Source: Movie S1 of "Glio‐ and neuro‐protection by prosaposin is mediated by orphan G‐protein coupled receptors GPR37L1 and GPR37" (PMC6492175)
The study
The authors grow primary astrocytes from the brains of newborn (P2) Wistar rats and test what the secreted protein prosaposin, its short peptide mimic TX14(A), and two orphan receptors, GPR37L1 and GPR37, do in these cells. One of their tests is a scratch wound assay.

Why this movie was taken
It is the reference condition of the scratch assay, in full medium (DMEM with 5% fetal bovine serum, a source of prosaposin); companion movies use prosaposin-depleted medium. No drug, stressor or knock-down vector is mentioned for this movie. A standardized scratch, 700–800 µm wide, was made in a confluent layer, and the well was imaged hourly in an IncuCyte system. Single panel, with no fluorescent marker described. The paper does not explain the colours; orange appears to be a software overlay on cell-covered area, with uncovered area grey. The printed clock runs from day 0, 0:00 to day 2, 0:00 (48 h). Field 1.01 x 1.07 mm; scale bar 200 µm.

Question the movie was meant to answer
How do the astrocytes and the scratched area behave over two days in full medium?

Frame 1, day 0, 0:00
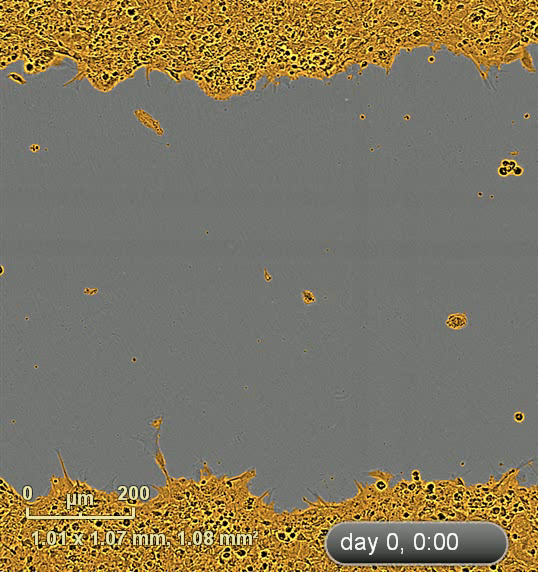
Primary rat astrocytes have lost their neighbours along two facing edges and now border a strip of bare substrate. In a confluent layer, cell–cell contacts hold astrocytes largely in place. In other astrocyte scratch studies, a free edge makes border cells polarize through β1-integrin and Cdc42 signalling (PMC5869003); Rac-driven protrusions and actin-driven traction then probably let them crawl inward, with spreading and division also able to add cover.

Serum feeds this response with many factors, including prosaposin, a proposed but still debated ligand of the receptors GPR37L1 and GPR37, reported to couple to Gi (PMC4648071). As the full-medium reference, this movie alone cannot isolate prosaposin's share; that needs the depleted-medium companions.

At time zero the wound is open, roughly 750 µm across, and both sheets behind it are dense and continuous. The margins are ragged, and fine spikes and a few slender processes already project from them, the longest being a thin strand from the lower sheet. These could be early protrusions or retraction fibres and cells stretched by the scratch; one frame cannot tell. The few isolated bodies in the gap are probably survivors or fragments left by the scratch: one elongated and a few flattened ones look attached, while the round, refractile clusters could be loosely attached living cells or detached, dying ones.

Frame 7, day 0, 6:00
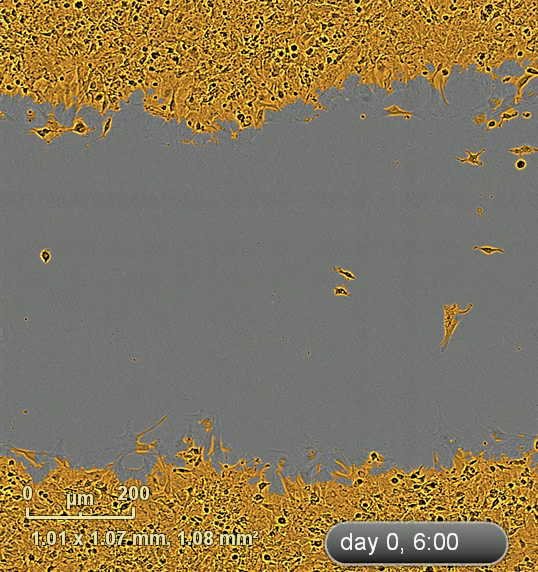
The astrocytes turn from cut margins to active invasion, but the two borders do not start together. The upper border creeps forward from the first hour at about 8 µm/h, rises to about 11 µm/h after 4:00, and by 6:00 has gained about 55 µm; the lower holds its line for about two hours, then mainly fills its bays. Broad, thin lamellae edge both borders by 2:00–4:00. The lower sheet's delay may reflect re-adhesion and Rac-driven polarization before traction builds, or simply its more deeply indented edge. Because the overlay misses the thinnest lamellae, cells reach further than the coloured edge suggests. Some leaders are elongated and partly separated from their neighbours, suggesting loosely coupled crawling, although the main sheets remain continuous.

The round cluster in the gap holds viable cells: most flatten, extend processes and disperse from about two hours, while one stays round. A larger flattened survivor lower in the gap elongates too, whereas the elongated body near the upper sheet barely moves and is reached by the advancing border at 5:00–6:00. Two small cells now sit mid-gap where one broad cell did at 5:00; division or arrival could explain this at hourly sampling.

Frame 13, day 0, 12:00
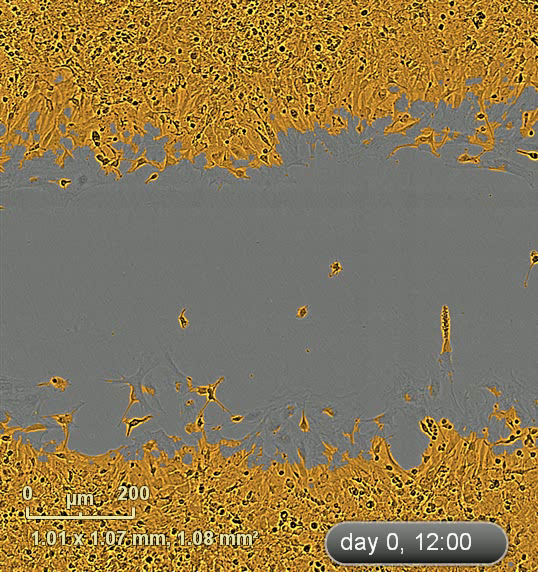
The astrocytes have moved from first protrusion to sustained invasion from both sides. The upper sheet advances roughly 60 µm, further at its leading tongues, its rear cells stretched toward the wound behind the leaders. The dense lower margin moves much less, but flat, branched cells now reach over 100 µm ahead of it. The overlay misses much of their lamellae, so it understates this advance. This looseness suggests that individual traction contributes alongside sheet movement. The smooth concave arcs between lower leaders probably reflect edge tension between anchored points.

Division also adds cells: a process-bearing cell that has rounded up in the gap becomes two-lobed at 7:00, and two daughters spread processes by 8:00 and separate by 10:00. The mid-gap pair probably arose the same way, because a thin strand, perhaps the last bridge between daughters, joins its two cells at 7:00–8:00 before they part and wander without clear direction. Such small, fast cells could be contaminating microglia or oligodendrocyte precursors, both known residents of neonatal glial cultures. The larger survivor narrows into a strap, its tail nearing the lower lamellae.

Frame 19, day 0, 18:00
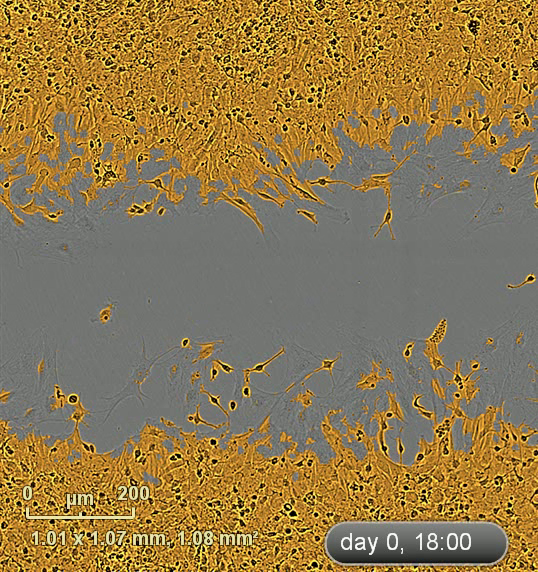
The astrocytes keep invading from both sides at about 10–15 µm/h with no sign of slowing, so the strip between leading cells narrows from roughly 330 to 200 µm, less where faint, flat upper-sheet cells reach furthest. Above, streams of elongated cells slant into the gap, some touching only by processes, and one hangs from such a chain by 17:00–18:00, consistent with leader-follower traction. The patches the overlay leaves open behind this front are probably mostly thin, stretched cells.

The lower dense margin still moves little; instead, its fringe fills. Slender, brighter cells now crowd among flat lamellae, perhaps crawling over them, and partly bridge a bay that stayed open until about 16:00. These may be a different glial type. Rounded pairs near the upper front suggest further division, but hourly sampling cannot confirm it.

At least one mid-gap wanderer joins the lower fringe by 18:00. The strap cell shortens as lower cells reach it, weakening any idea that it was leading closure.

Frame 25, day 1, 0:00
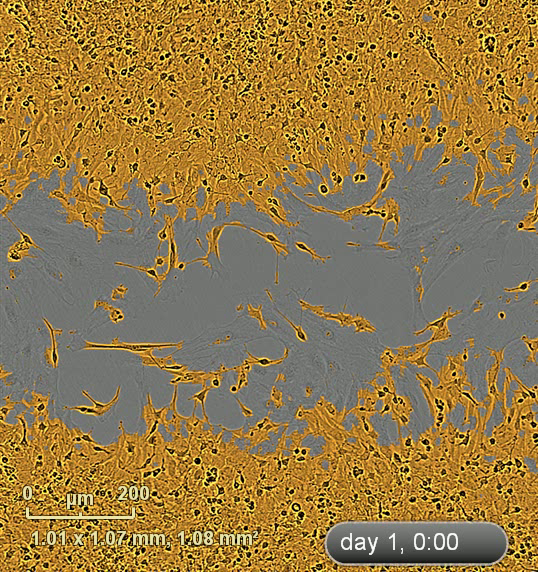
The astrocytes pass from advancing on one another to meeting. Thin, flat cells from the two sheets come together along one flank by about 22:00–23:00, and by 0:00 a long process from an upper cell reaches the lower fringe on the opposite side. The open strip is breaking into pockets, almost pinched off centrally, although the overlay still marks much of the bridged area as uncovered. Closure begins with sparse leaders, and the dense sheets lag: the upper moves perhaps 50 µm, the lower much less, leaving one of its bays open. First contacts probably limit protrusion locally and may seed new cell–cell junctions, which phase-type contrast cannot show.

The slender bright cells keep changing shape and direction. Cells leaving the upper front join the mid-gap wanderer from 21:00. A branched lower cell seems to round up with beaded processes at 23:00, where a spindle nearly 200 µm long lies at 0:00; retraction or mitosis are both possible, but no daughters are clear. The strap cell becomes branched and merges into the fringe.

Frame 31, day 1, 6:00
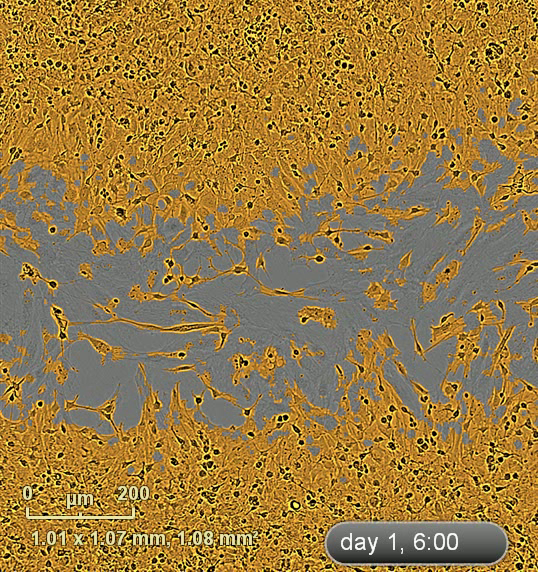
The astrocytes pass from first contact to bridging most of the wound with a thin, loose layer. Flat cells from both sheets spread into the pockets between them: one pocket over 150 µm wide narrows to a wedge of about 100 µm by 1:00, and most of that flank is textured with faint cell bodies by 3:00. The dense margins advance only about 35 µm each, so closure here comes mainly from spreading and migration of sparse cells, probably Rac-driven lamellae anchoring across bare substrate. By 6:00 only scattered pockets look bare, the clearest being the persistent bay along the lower margin; the overlay now badly understates cover.

Thicker patches appear among the bridging cells, perhaps cell bodies following their lamellae or slender cells spreading. One slender cell beside a late pocket repeatedly reshapes its processes, becoming three-armed around 3:00–4:00 and two-armed by 5:00. The long spindle persists and lengthens to about 220 µm; at 1:00 it is kinked into two tapering segments joined end to end, so it may be one re-spread cell or two daughters, and no second cell body settles which. Clustered round cells at 3:00 might be dividing, but no daughters can be traced.

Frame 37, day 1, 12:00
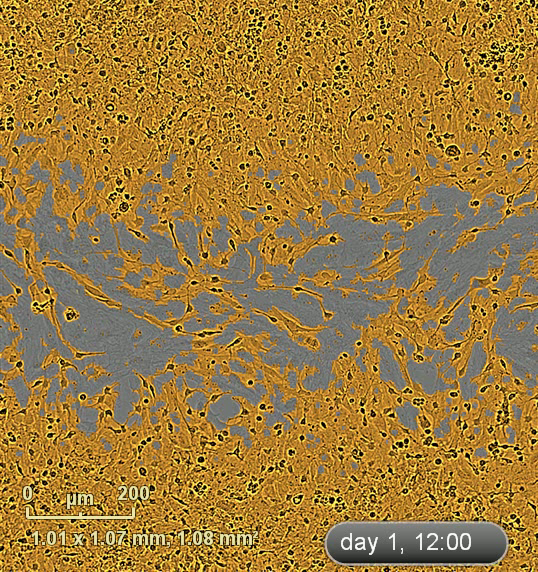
The astrocytes pass from thinly bridging the wound to consolidating that bridge, while the dense margins barely move. The last large smooth pocket near the upper front is still open at 7:00, small at 8:00 and textured with flat cell surface by 9:00. Thicker cell patches then join up, especially ahead of the lower sheet, where isolated clumps become an irregular network reaching mid-wound. Along the flank where the sheets first met, elongated cells string into an oblique chain by 11:00–12:00, with thin flat cells on either side. This thickening probably combines cell bodies arriving behind their lamellae with slender cells moving over the flat layer; division may contribute, but the paired round cells cannot be followed to daughters.

The slender cells remain restless on the bridged surface, consistent with a motile population on a flat astrocyte carpet. One in mid-wound stretches a long, club-ended process from about 10:00, while the long spindle shifts and loses its shape by 8:00–9:00.

The lower bay splits into smaller pockets; one neighbouring pocket stays smooth and rounded even as it shrinks, perhaps because taut cell edges or local crowding slow lamella entry.

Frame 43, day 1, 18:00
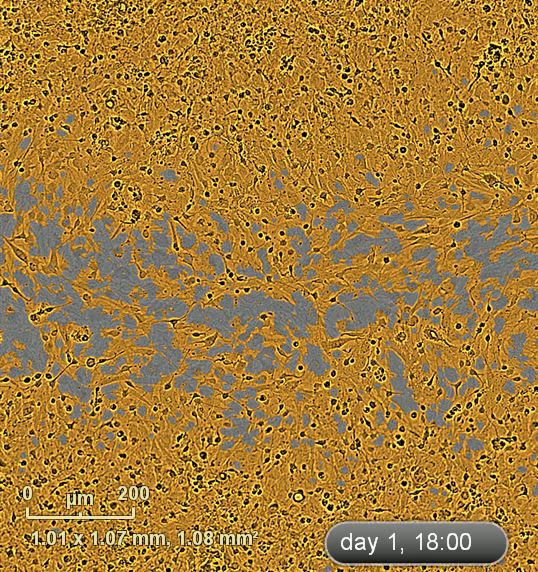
The astrocytes are thickening their thin bridge into a more continuous tissue, through the middle and toward the flank where the sheets met later. Separate cell clumps join from both sides, and by 15:00–17:00 a band of elongated cells spans mid-wound, many lying along the wound rather than across it; this alignment is strongest around 16:00. Once opposing fronts meet, contact inhibition and crowding probably turn cells sideways, although neighbour-guided alignment would look similar.

More compact, rounded bodies gather within the bridge, with pairs at 14:00 and 16:00. They could be dividing astrocytes or slender cells settling on the flat layer; none can be followed to daughters. The slender cell with the club-ended process shortens it and becomes compactly branched by about 15:00.

The smooth, rounded pocket by the lower margin shrinks to a crescent at 15:00 and is textured by about 17:00, suggesting lamellae finally entered it. The flank where the sheets first met remains thinnest, so early contact did not mean early filling. Overlay cover jumps after 17:00 across the whole wound, perhaps too abruptly for growth alone; a focus or segmentation shift may contribute.

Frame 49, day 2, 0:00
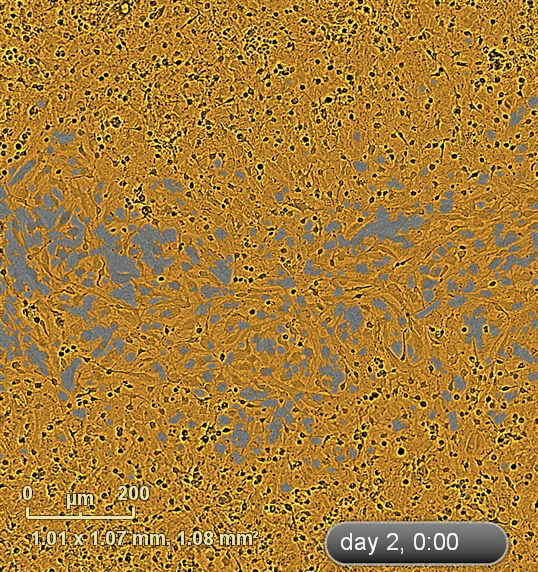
The astrocytes finish by turning their patchy bridge into a nearly continuous tissue, though not yet one like the original layer. Elongated cells link into long bands, and neighbouring clumps merge around them. The oblique chain of cells across the thin flank becomes a longer, continuous band by about 20:00. Some bands still run along or obliquely to the wound, but over the repaired strip as a whole that alignment fades until cells point almost equally in all directions. Filling from many sides probably blurs the sideways order left by the meeting fronts.

The thin flank fills last. Its evenly flat area persists until about 22:00, when a cell body appears within it and spreads by 0:00, either arriving or thickening on an already flattened sheet. Overlay cover there slips back at 19:00, supporting a segmentation contribution to the earlier jump. A process hanging from the upper front stays extended until 23:00, then is lost.

At 48 h the middle of the repaired strip holds roughly a quarter as many compact, rounded bodies per area as the flanking sheets, so cover has recovered ahead of the density of these cells. Prosaposin's contribution remains untested here.

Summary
Astrocytes given a free edge closed the scratch mainly by crawling and spreading from both sides. The upper margin crept forward from the first hour and was about 55 µm ahead by 6:00; the lower held for about two hours, and both put out broad lamellae. By 12:00, stretched cells followed the upper front, while flat, branched cells ran over 100 µm ahead of the slower lower sheet. In other astrocyte scratch studies such polarized advance depends on integrin and Cdc42 signalling (PMC5869003), which was not measured here. One cell in the gap rounded and divided at 6:00–8:00, and a second pair joined by a thin strand probably arose the same way, so proliferation contributed, to an unknown extent.

Thin cells from opposite sheets met at about 22:00–23:00 on day 0, and by day 1, 6:00 they bridged most of the wound. Thicker cell patches then joined over this bridge, with a mid-wound band of elongated cells by 15:00–17:00. The flank where the sheets first met was the last to thicken. At 48 h the wound was nearly covered, but its tissue remained looser than the flanking sheets.

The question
For this field the movie answers clearly: in full medium, astrocytes invade from both edges and nearly close a roughly 750 µm scratch within 48 h. The frames at 0:00, 12:00 and day 1, 0:00 show the open wound, the advancing fronts and first bridging; day 1, 12:00 and day 2, 0:00 show consolidation. Exact closure time is only partly answered, because the overlay misses thin lamellae and still marks patches open at 48 h. The balance of migration, spreading and division is also unresolved. This movie alone cannot show whether prosaposin, GPR37L1 or GPR37 drives closure. The companions give context: overlay cover of the imaged area rises from about 15% to 93% here, but only from 17% to 33% in prosaposin-depleted medium. With TX14(A) added back it reaches 92%, or 90% with the control knock-down vector, against 24% when both receptors are knocked down. That fits a receptor-dependent role, but each is a single field and needs replicates.

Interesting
1. Thin lamellae cover the substrate hours before thicker tissue forms. Repair may have a fast spreading phase and a slower filling phase. In the depleted-medium companion, thin, flat cells also spread far into the gap, more slowly, yet little thick tissue follows, so filling may be hit as hard as spreading. I am fairly confident of the order, less of the cause. Membrane-labelled cells, EdU and a division blocker would separate spreading from proliferation.

2. Slender, restless cells move in the gap and apparently over flat astrocytes. They could be microglia, oligodendrocyte precursors or a motile astrocyte state. Their behaviour is clear; their identity is a guess. Staining for Iba1, NG2/Olig2 and GFAP after imaging, then repeating the scratch in purified cultures, would test it, including whether they carry part of the apparent prosaposin response.

3. Cells in mid-wound tend to lie along the wound after the fronts meet, most clearly around day 1, 16:00, and this order fades by 48 h. Contact inhibition or mutual alignment could turn them, or cells already lying that way could thicken; later filling may then mix directions. The bias is modest and the mechanism unknown. Tracking labelled nuclei and cell axes, with N-cadherin perturbed, would distinguish these.

